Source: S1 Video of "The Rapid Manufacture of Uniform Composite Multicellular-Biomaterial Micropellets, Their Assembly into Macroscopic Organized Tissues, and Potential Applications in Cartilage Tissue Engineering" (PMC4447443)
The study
The authors culture human bone marrow mesenchymal stem/stromal cells (MSC) in microwells, with or without micron-sized particles of lyophilized bovine cartilage ("cartilage dust"), in medium that induces cartilage differentiation.

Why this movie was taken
It is the cells-only condition, without cartilage dust; a companion movie has cells plus dust. About 180 MSC per microwell were seeded and centrifuged (400xg, 5 min) into a PDMS insert treated with Pluronic to prevent cell attachment. Single greyscale view by live-cell microscopy, apparently transmitted light (the exact mode is not stated); no fluorescent markers. The rounded squares are microwells, nominally 360 x 360 µm and 180 µm deep; one is whole and its neighbours are cut off by the frame edge. Kept at 37°C, 5% CO2 and atmospheric oxygen, with no medium change. The printed clock (h:m:s) runs from 00:00:00 to 92:10:00; the frame interval is not stated. No scale bar.

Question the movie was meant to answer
How do MSC without added matrix behave and arrange themselves in the microwells over this period, and on what time scale?

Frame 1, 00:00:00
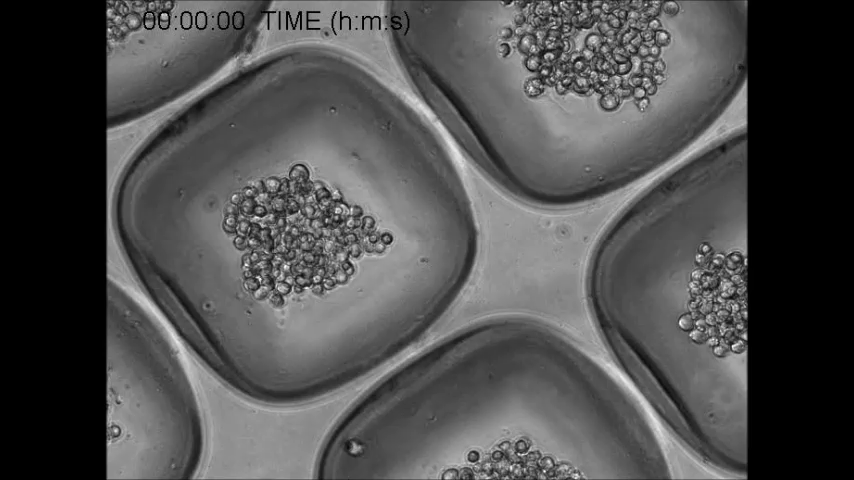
Human bone marrow MSC are normally adherent and contractile, spreading on a substrate through integrins and pulling with actomyosin. Here Pluronic on the PDMS denies them that anchorage, so the only surfaces they can hold are each other and whatever matrix they secrete. In other MSC cultures, cells in this position first touch through integrin–matrix links and cadherins (notably N-cadherin), then cortical tension compacts them into a spheroid. This resembles the mesenchymal condensation that precedes cartilage formation, and the chondrogenic medium is meant to push them toward making collagen II and aggrecan over days to weeks. Without cartilage dust, the movie tests what cell–cell adhesion and contractility achieve on their own, and how fast.

At time zero the MSC are gathered but show no sign of having formed a tissue. Each cell is still round and separately outlined, as expected after detachment into suspension, and none is visibly spread on the well floor. The heaps have ragged edges, protruding single cells and, in the upper well, open gaps, so there is little sign of shared surface tension. Centrifugation and settling probably put them together, rather than active aggregation. Cell diameters vary, and heap sizes seem to differ between wells, though most are cropped. Whether adhesions have begun cannot be seen without labels.

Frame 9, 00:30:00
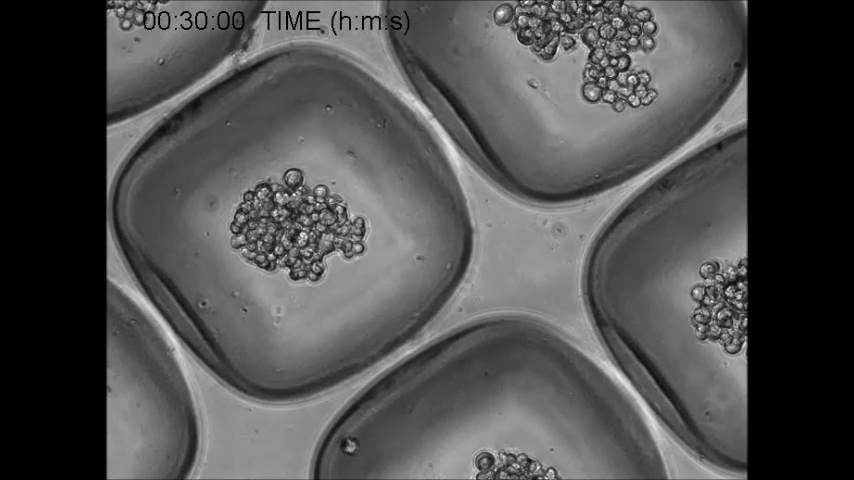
The MSC are already pulling on one another. Within half an hour the heap in the whole well draws in from all sides to roughly two-thirds of its starting footprint, and the trailing cells at its edge retract with it as a lobe. No comparable number of cells leaves, so they must be packing tighter or climbing into more layers.

In the upper well, the loose sheet gathers into dense lobes, and the spaces between them widen into a deep cleft spanned by a narrow neck of cells. Settling alone would not readily open such gaps, whereas local contraction of a patchily connected sheet would. This suggests that load-bearing contacts now exist, which the first frame could not show.

The speed points to adhesion proteins and actomyosin the cells already carry, rather than new gene expression from the chondrogenic medium. Cells remain round and individually outlined, so this is probably early gathering, with little flattening of cell against cell yet.

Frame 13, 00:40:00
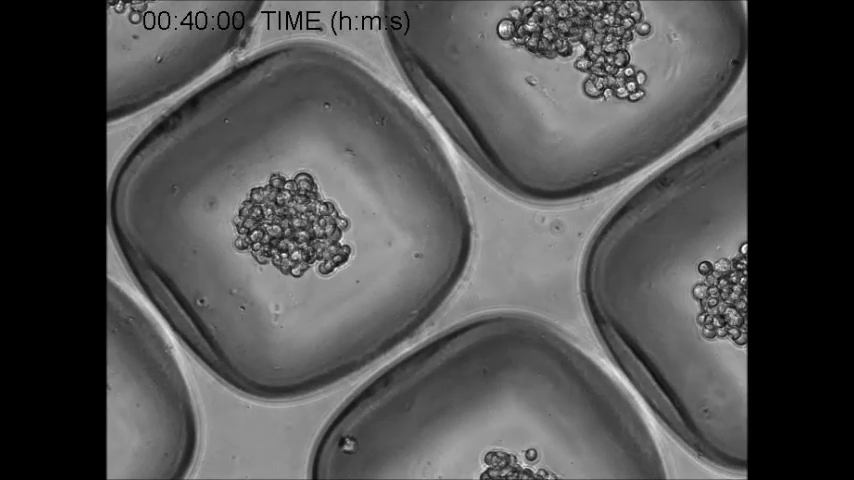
The MSC keep hauling in their outliers at only slightly below the earlier pace: the heap in the whole well loses roughly another eighth of its footprint in ten minutes. Much of that comes from the side lobe, which swings in against the main mass as a unit. Its cells therefore hold each other well enough to move together. The large cell that protruded at the top now sits closer among its neighbours. It and the lobe shift the same way around the margin, so uneven pulling may be turning the heap slightly as it tightens.

In the upper well, the hanging lobe is drawn up and its connecting neck becomes shorter and stouter, so this bridge carries tension without breaking. A lone rounded cell near the wall of the lower well stays put, which fits pulling through contacts better than attraction at a distance, though one cell is weak evidence.

Cells are still individually outlined and the edges bumpy, so adhesion has probably not yet flattened cells into a smooth spheroid surface.

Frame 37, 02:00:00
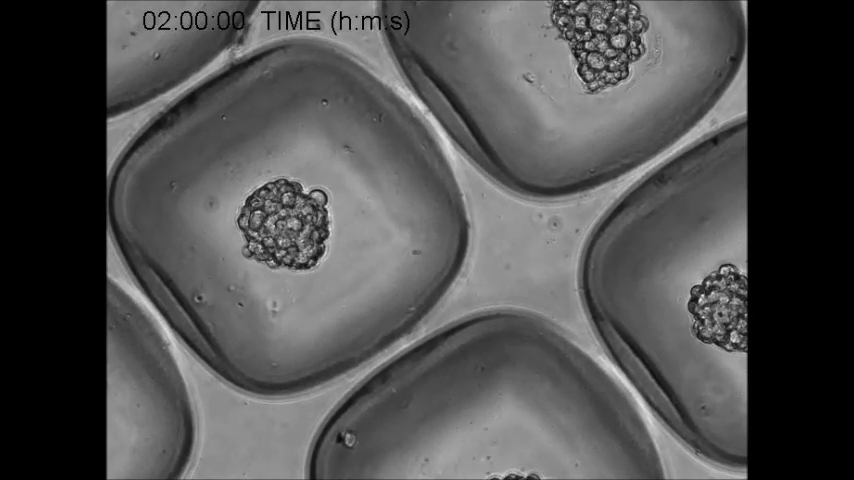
The MSC have largely finished gathering and now form compact, rounded aggregates. In the whole well the trailing lobe is absorbed and the footprint falls by about another quarter, to a little under half of its starting value, mostly in the first 40 minutes, after which it barely changes. The fast contraction seen earlier has therefore slowed, probably because loose space is used up and the crowded cells resist further compression.

The same rounding happens in the right-hand well, where protruding cells are drawn into the margin. In the upper well, the patches consolidate into one thick mass, as expected if tension acts across the whole cluster, though cropping hides part of it. From about 01:10 a thin pale sheet with a granular patch lies on the floor beside this mass, and by 02:00 a faint skirt edges its tip. A few cells there have probably spread on the well floor or swollen and burst, so Pluronic may not block every attachment.

One large round cell stays perched on the whole-well aggregate for the last 40 minutes or so, perhaps poorly adhesive or damaged. Its steady position argues against the sustained turning I suggested. Surface cells still bulge individually. The lone cell in the lower well remains unrecruited.

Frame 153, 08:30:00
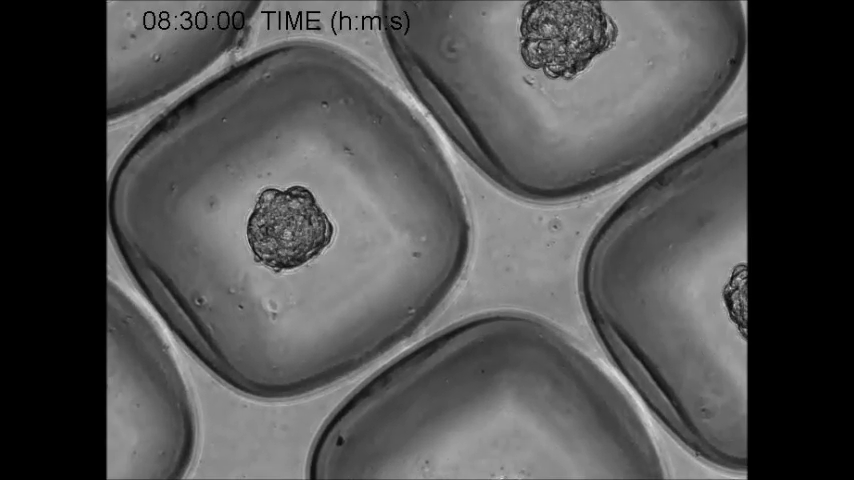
The MSC are now turning a heap of rounded cells into a cohesive tissue. The whole-well aggregate loses about a sixth of its footprint, nearly all of it by six hours, and cells that stood out like grapes press together, their outlines fade from the interior and the margin smooths into a few broad lobes. This compaction is far slower than the initial gathering. It probably reflects cadherin contacts widening and cortical tension flattening cells against each other, perhaps with newly deposited matrix.

The upper aggregate lags. The flat patch beside it fades by about three hours, while a granular cell at its tip bulges out in a thin, round skirt or balloon, then shrinks and stays attached to the tapering tail. By about 07:20 the tail is largely drawn in, and the aggregate rounds and shifts across the floor. That cell may have been a partial anchor, spreading weakly, or a ballooning, dying cell; its viability is unknown.

The perched cell is no longer distinct by three hours, and I cannot tell whether it was incorporated or lost. Aggregates shift different ways, two partly or wholly out of view, so they are not firmly anchored. The lone cell in the lower well leaves the wall at 02:40, just as a similar round body appears close to the aggregate, so it probably slid down the slope and joined out of view.

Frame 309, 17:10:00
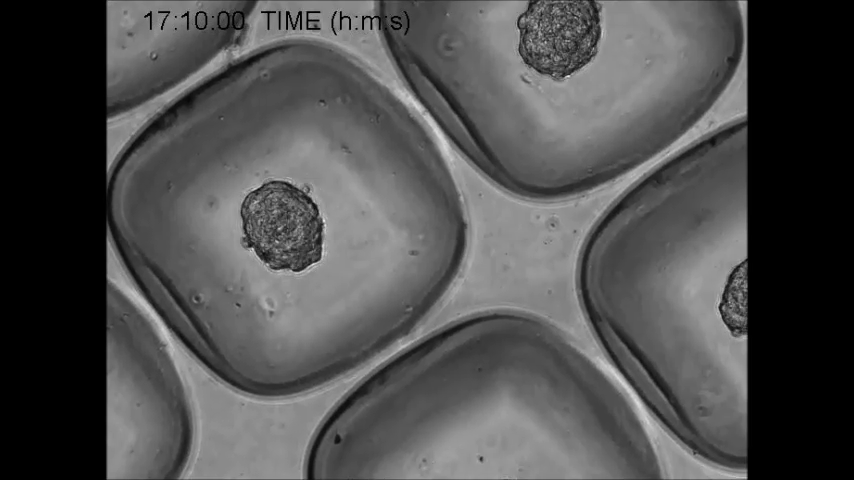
The MSC aggregates now behave as cohesive bodies that remodel and turn without shrinking further. In the whole well the bulging cells flatten into the margin, while the footprint stays level and then rises by nearly a tenth. The upper aggregate, which lagged, becomes a smooth, nearly round mass by about 14 hours. This fits cell–cell adhesion and cortical tension now minimising free surface; matrix may contribute but cannot be seen.

The whole-well aggregate does not simply become rounder. Between 12:20 and 12:40 its near-circular outline becomes a distinct oval, its surface pattern changes and its footprint jumps, all within 20 minutes. This is too sudden for growth, so a flattened or elongated body has probably tumbled to show another face. From 13:20 to 14:00 the oval turns clockwise by about 75°, with all sides of the margin moving through the same angle. That is rotation of the whole body rather than internal contraction, and it revives the turning I had discounted, though it then stops.

Small round bodies, smaller than the original cells, appear on the margins of the whole-well and right-hand aggregates. They are perhaps blebs or fragments from dying cells.

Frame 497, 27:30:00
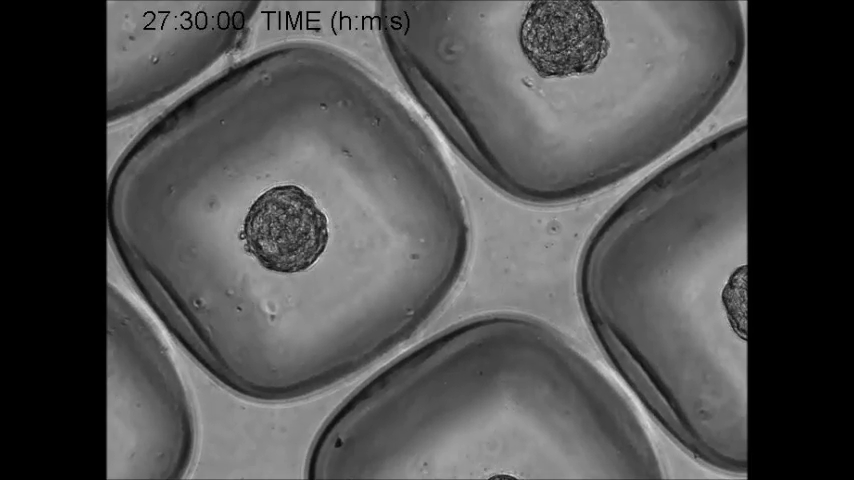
The MSC aggregates keep remodelling and turning at nearly constant size. The whole-well aggregate remains an oval, and between about 20:10 and 23:10 it turns counterclockwise by roughly half a turn, in bursts with pauses, its round bodies carried along with it. Near 23:00 the oval gives way to a nearly circular outline, with a footprint a few percent smaller. So sudden a change fits a tumble back to a rounder face as well as reshaping. Cell traction at the base could drive the turning; in other cell types, spheroids embedded in matrix also rotate stochastically as their cells migrate together (PMC10039078).

By the end, fine curved contours run parallel to much of its edge. The outer cells have probably flattened and elongated around the surface. In spheroids of human bone marrow fibroblasts, edge cells are slightly elongated and form a skin under tension that depends on myosin (PMC6329783); such a rind here would favour a round shape. The contrast cannot show whether matrix contributes.

Rounding is not uniform: the upper aggregate remains somewhat angular, and the right-hand one briefly extends a bump near 20 hours. The lower well's aggregate moves back into view relative to its walls, so it is still unanchored. No cells visibly spread on the floor in this interval.

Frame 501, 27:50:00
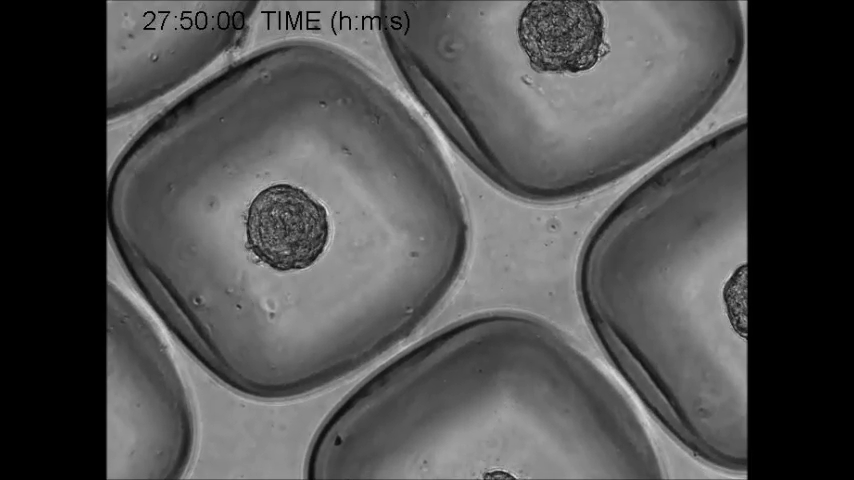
The MSC aggregates keep their size but are still moving at the surface. In the whole well, two small round bodies on the margin travel together about 15–20° around the edge in 20 minutes, keeping roughly the same spacing. Followed frame to frame, they are very probably the same bodies, which resolves part of my earlier doubt. They could be carried by a turning aggregate or by a sheet of surface cells crawling beneath them. A shallow notch on the opposite margin hardly moves, so rigid turning of the whole body is not secure; surface flow or local reshaping could explain the mismatch.

The curved contours now form arcs well inside the edge, which fits elongated cells wrapping around the spheroid, though a small tilt or focus change could also expose them. The upper aggregate's lower margin goes from angular to more lobed, so its surface cells still redistribute tension locally without further overall compaction.

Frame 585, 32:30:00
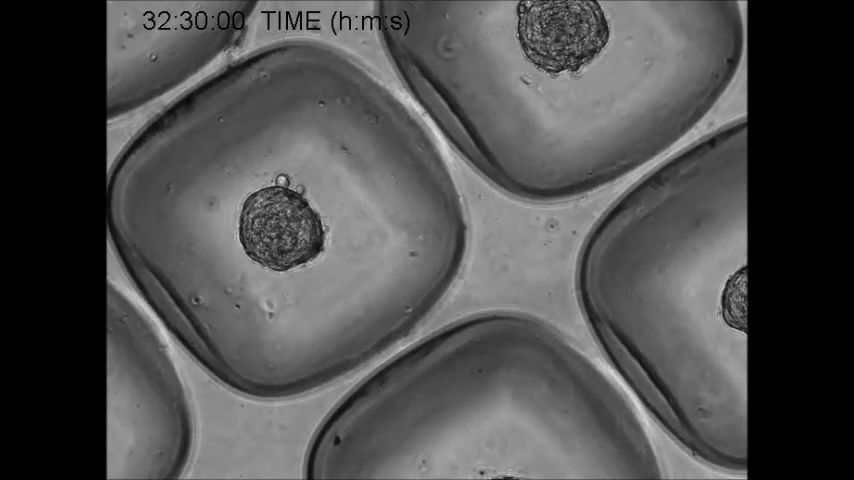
The MSC aggregates have stopped compacting but still shed or expose material at their surfaces. In the whole well, a low cap rises on the margin by about 30 hours, swells over the next 40 minutes and by 31:40 becomes two pale, round bodies, which stay attached and hold their places to the end. The larger is roughly cell-sized, so it is probably a cell squeezed out by the tensioned outer layer, or a large bleb from a dying cell; no viability marker separates these. It could also have been carried into profile from above or below.

The earlier pair on the opposite margin is no longer distinct after about 29 hours, so these are probably not the same bodies. Since the new ones barely travel, surface movement seems intermittent rather than steady rotation.

The upper aggregate rounds further and now shows concentric contours too, supporting a wrapping layer of elongated cells as a shared outcome. The lower aggregate slides almost out of view, so it is still unanchored.

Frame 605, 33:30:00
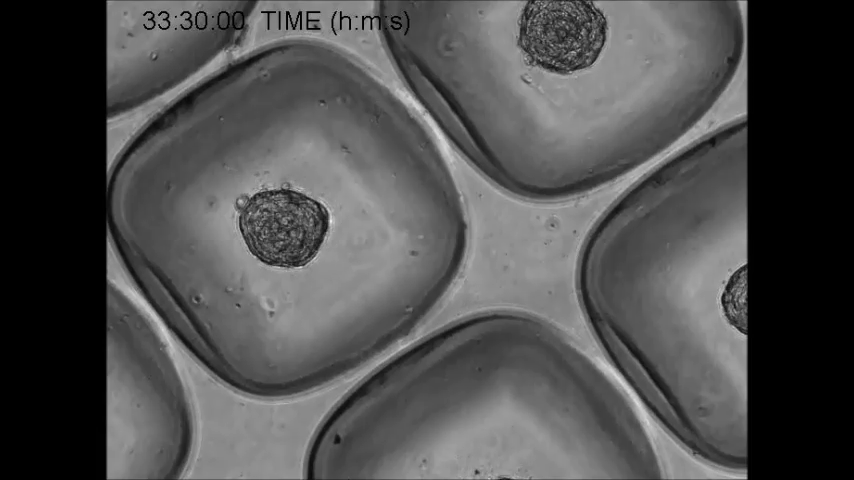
The whole-well aggregate now turns as one cohesive body without changing size. For the first half hour, its larger round body stays nearly still while the smaller one slips away around the margin, so local surface cells are probably moving relative to each other. From about 33:00, both bodies and a blunt dark corner on the margin sweep roughly 45–55° the same way in 30 minutes, keeping similar spacing. Three landmarks moving together favour rotation of the whole aggregate over the surface flow I could not exclude at 27:50, and the pause before it fits intermittent movement.

Traction by cells at the base, too weakly held to spread, could drive the turn, as could an imbalance of contractile forces; a fluid current is also possible. Both bodies stay attached, so the larger one has not been fully shed. The outline becomes more angular, so remodelling accompanies turning. The upper aggregate's lower margin smooths, by rearrangement or turning, without clear further compaction.

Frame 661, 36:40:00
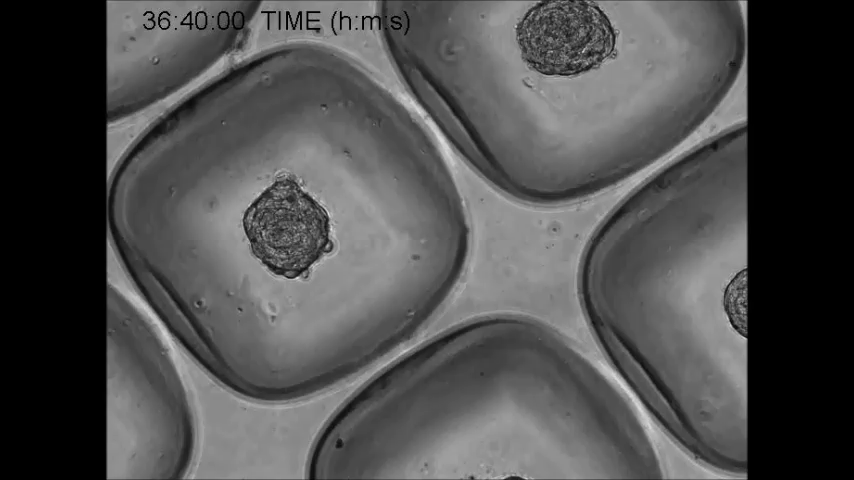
The MSC aggregates turn and change shape, so the compacted state is still being actively remodelled. In the whole well, the turn pauses until 35:00, then resumes the same way: between 35:00 and 35:50 all sides of the margin sweep about 110° counterclockwise. A round body that had sat on one side is carried toward the opposite side during this turn. The turning is therefore intermittent but keeps one direction here. A sharp corner juts out at 34:00 and retracts within 40 minutes, probably as a few surface cells protrude or contract.

During the turn a large, pale, thin-walled body balloons from the margin at 35:20, travels with it and is gone or collapsed by about 36:20, as a bleb or swollen dying cell would. Fine material also appears from about 34:40; viability is unknown.

The body flattens on one side, then elongates, ending lozenge-shaped with a blunt cap and several round bodies along the far margin. Its footprint rises by about a tenth between 35:20 and 36:40. This is fast and coincides with turning, so tilt or relaxed tension explains it better than growth. The upper aggregate also becomes oval and bears new small bodies. Neither disperses, so cohesion holds.

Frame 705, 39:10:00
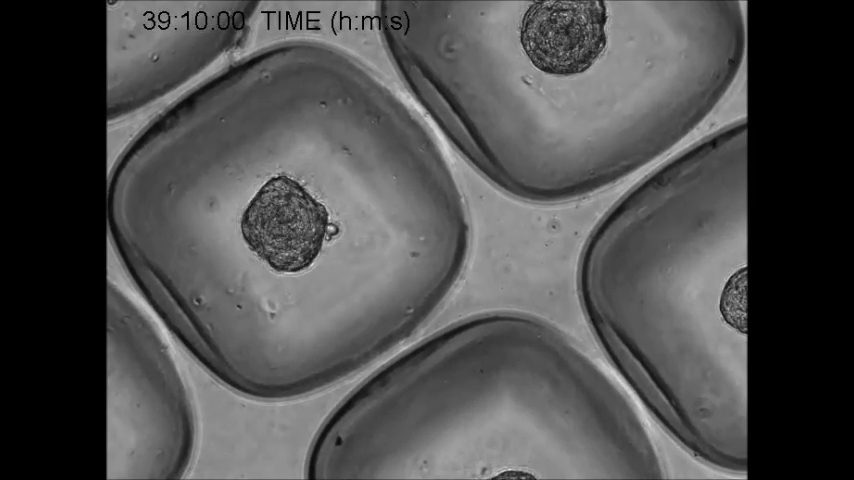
The MSC aggregates recover part of their rounded form but keep the footprint gained by 36:40, so the elongation was reversible while the wider outline was not. In the whole well the blunt cap is drawn in within about 20 minutes. A lobe then bulges beside a shallow notch near 38:20 and is gone by 39:10, leaving a blunt diamond of much the same footprint. Cells at the surface probably contract and relax locally while the core stays cohesive.

The aggregate rocks a little, turning back about 30° near 37:30, and then from 38:40 to 39:00 turns counterclockwise by about 25–30°. The pale round body on the margin shifts with it and now has smaller bodies beside it, so it is carried by the whole body rather than crawling alone. That it stays rounded and unflattened fits an extruded or dying cell held by a weak attachment, though viability is unknown.

The upper aggregate narrows from an oval toward a circle and its marginal bodies are no longer distinct; turning could contribute, and cropping hides its far side.

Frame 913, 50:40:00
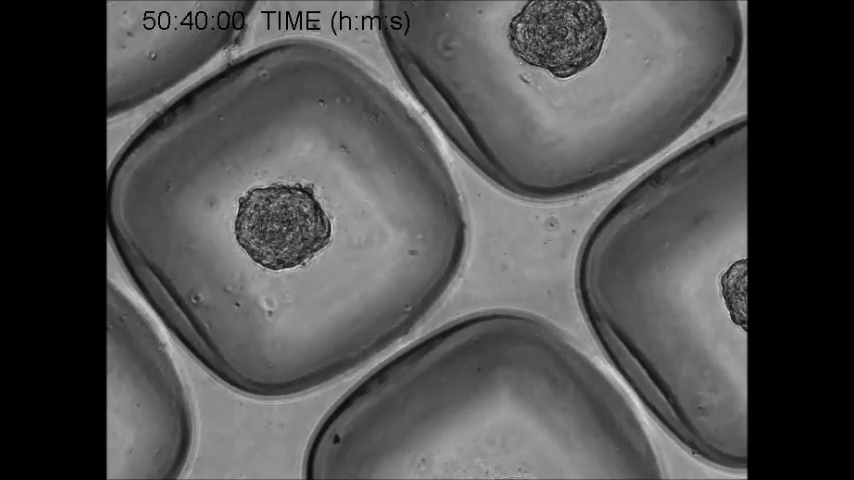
The MSC aggregates stay cohesive and show no further net compaction, but their surfaces lose some of their smoothness. In the whole well the blunt diamond becomes a rounder, slightly broad body with a similar or marginally larger footprint. The upper aggregate gains a lobe on its lower margin. Early matrix deposition could add volume, but relaxed tension or turning of an uneven body would look the same.

From about 46:50 to 50:40 small bulges roughen all three visible aggregates. Surface cells are probably rounding up, blebbing or being squeezed from the wrapping layer, and some may be dying.

The whole-well aggregate turns counterclockwise by about half a turn between 39:10 and 45:20, most of it in the first two hours, with its round bodies carried nearly to the opposite side. It then reverses, turning back by about 110° by 50:40, nearly half of that in the last half hour. All sides of the margin move together, so this is rotation of the whole body. A persistent fluid current would not readily reverse it; shifting traction of cells at the base is a likelier guess. The lower aggregate leaves view by 43:00, still mobile, with small debris left on the floor of its well.

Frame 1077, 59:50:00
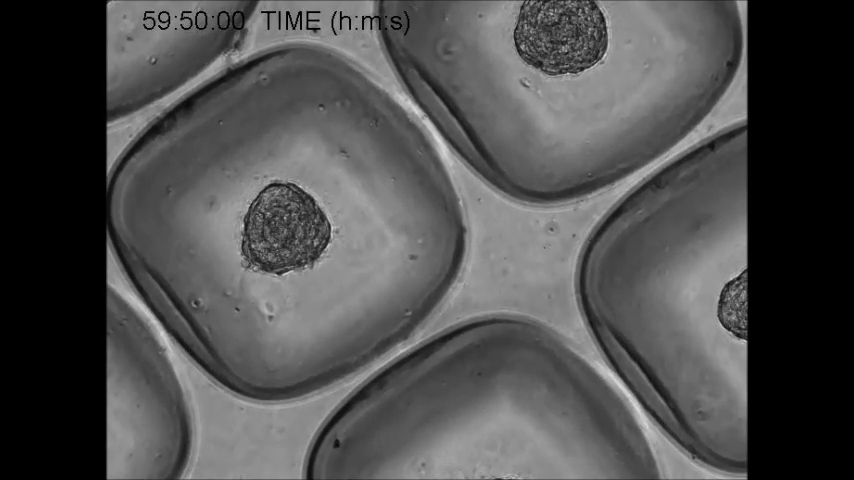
The MSC aggregates regain smooth, taut surfaces, so the roughening at 50:40 was a passing phase rather than the start of breakdown. The whole-well aggregate keeps turning clockwise, by about 80° up to 52:20 and some 140° by 55:00, and this carries the round bodies from the top of its margin to one side, where they cluster by 53:40. Most are no longer distinct by about 55:40, while fine material lingers beside that side. This fits blebs or dying cells being pushed out and partly shed as the wrapping layer tightens beneath them, though cell death is unconfirmed. Shedding has not quite stopped: near 59:00 another small round body hangs off the margin on a thin tether.

The body shifts from diamond to near-circle to rounded triangle, with a similar or slightly smaller footprint, so cortical contraction probably still varies around the surface. The upper aggregate passes through a similar beaded stage, then loses its lobe. The right-hand margin smooths too. The lower aggregate edges back into view, then largely withdraws, so it is still not firmly anchored.

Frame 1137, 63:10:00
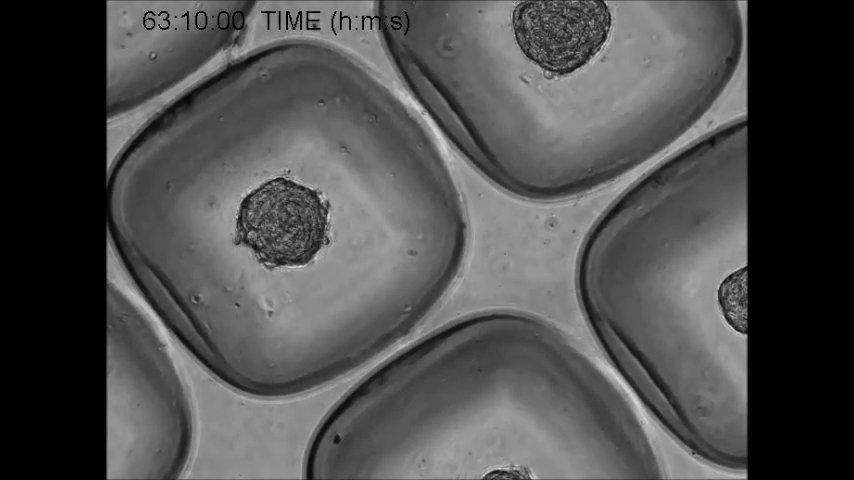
The MSC aggregates enter another spell of surface shedding or blebbing, while the body beneath stays compact. In the whole well the rounded triangle relaxes to a nearly circular outline by about 61:30 with much the same footprint, so its corners were temporary, probably uneven contraction in the wrapping layer. Small round bodies then become more numerous on opposite margins, and by 63:10 the edge is rough and faintly polygonal. Smooth and beaded states therefore seem to alternate. Dying or extruded cells, or active blebbing, could all contribute.

A pale round body appears over the face of the aggregate by 62:00 and stays near the same place, so bodies also sit on its upper or lower surface, and some earlier arrivals and losses at the margin may be passage in and out of profile. One marginal body shifts roughly 20–25° around by 62:00, then nearly stops, so movement remains intermittent.

The upper aggregate briefly carries several small bodies and tapers. The lower one moves back into view relative to its walls, still unanchored.

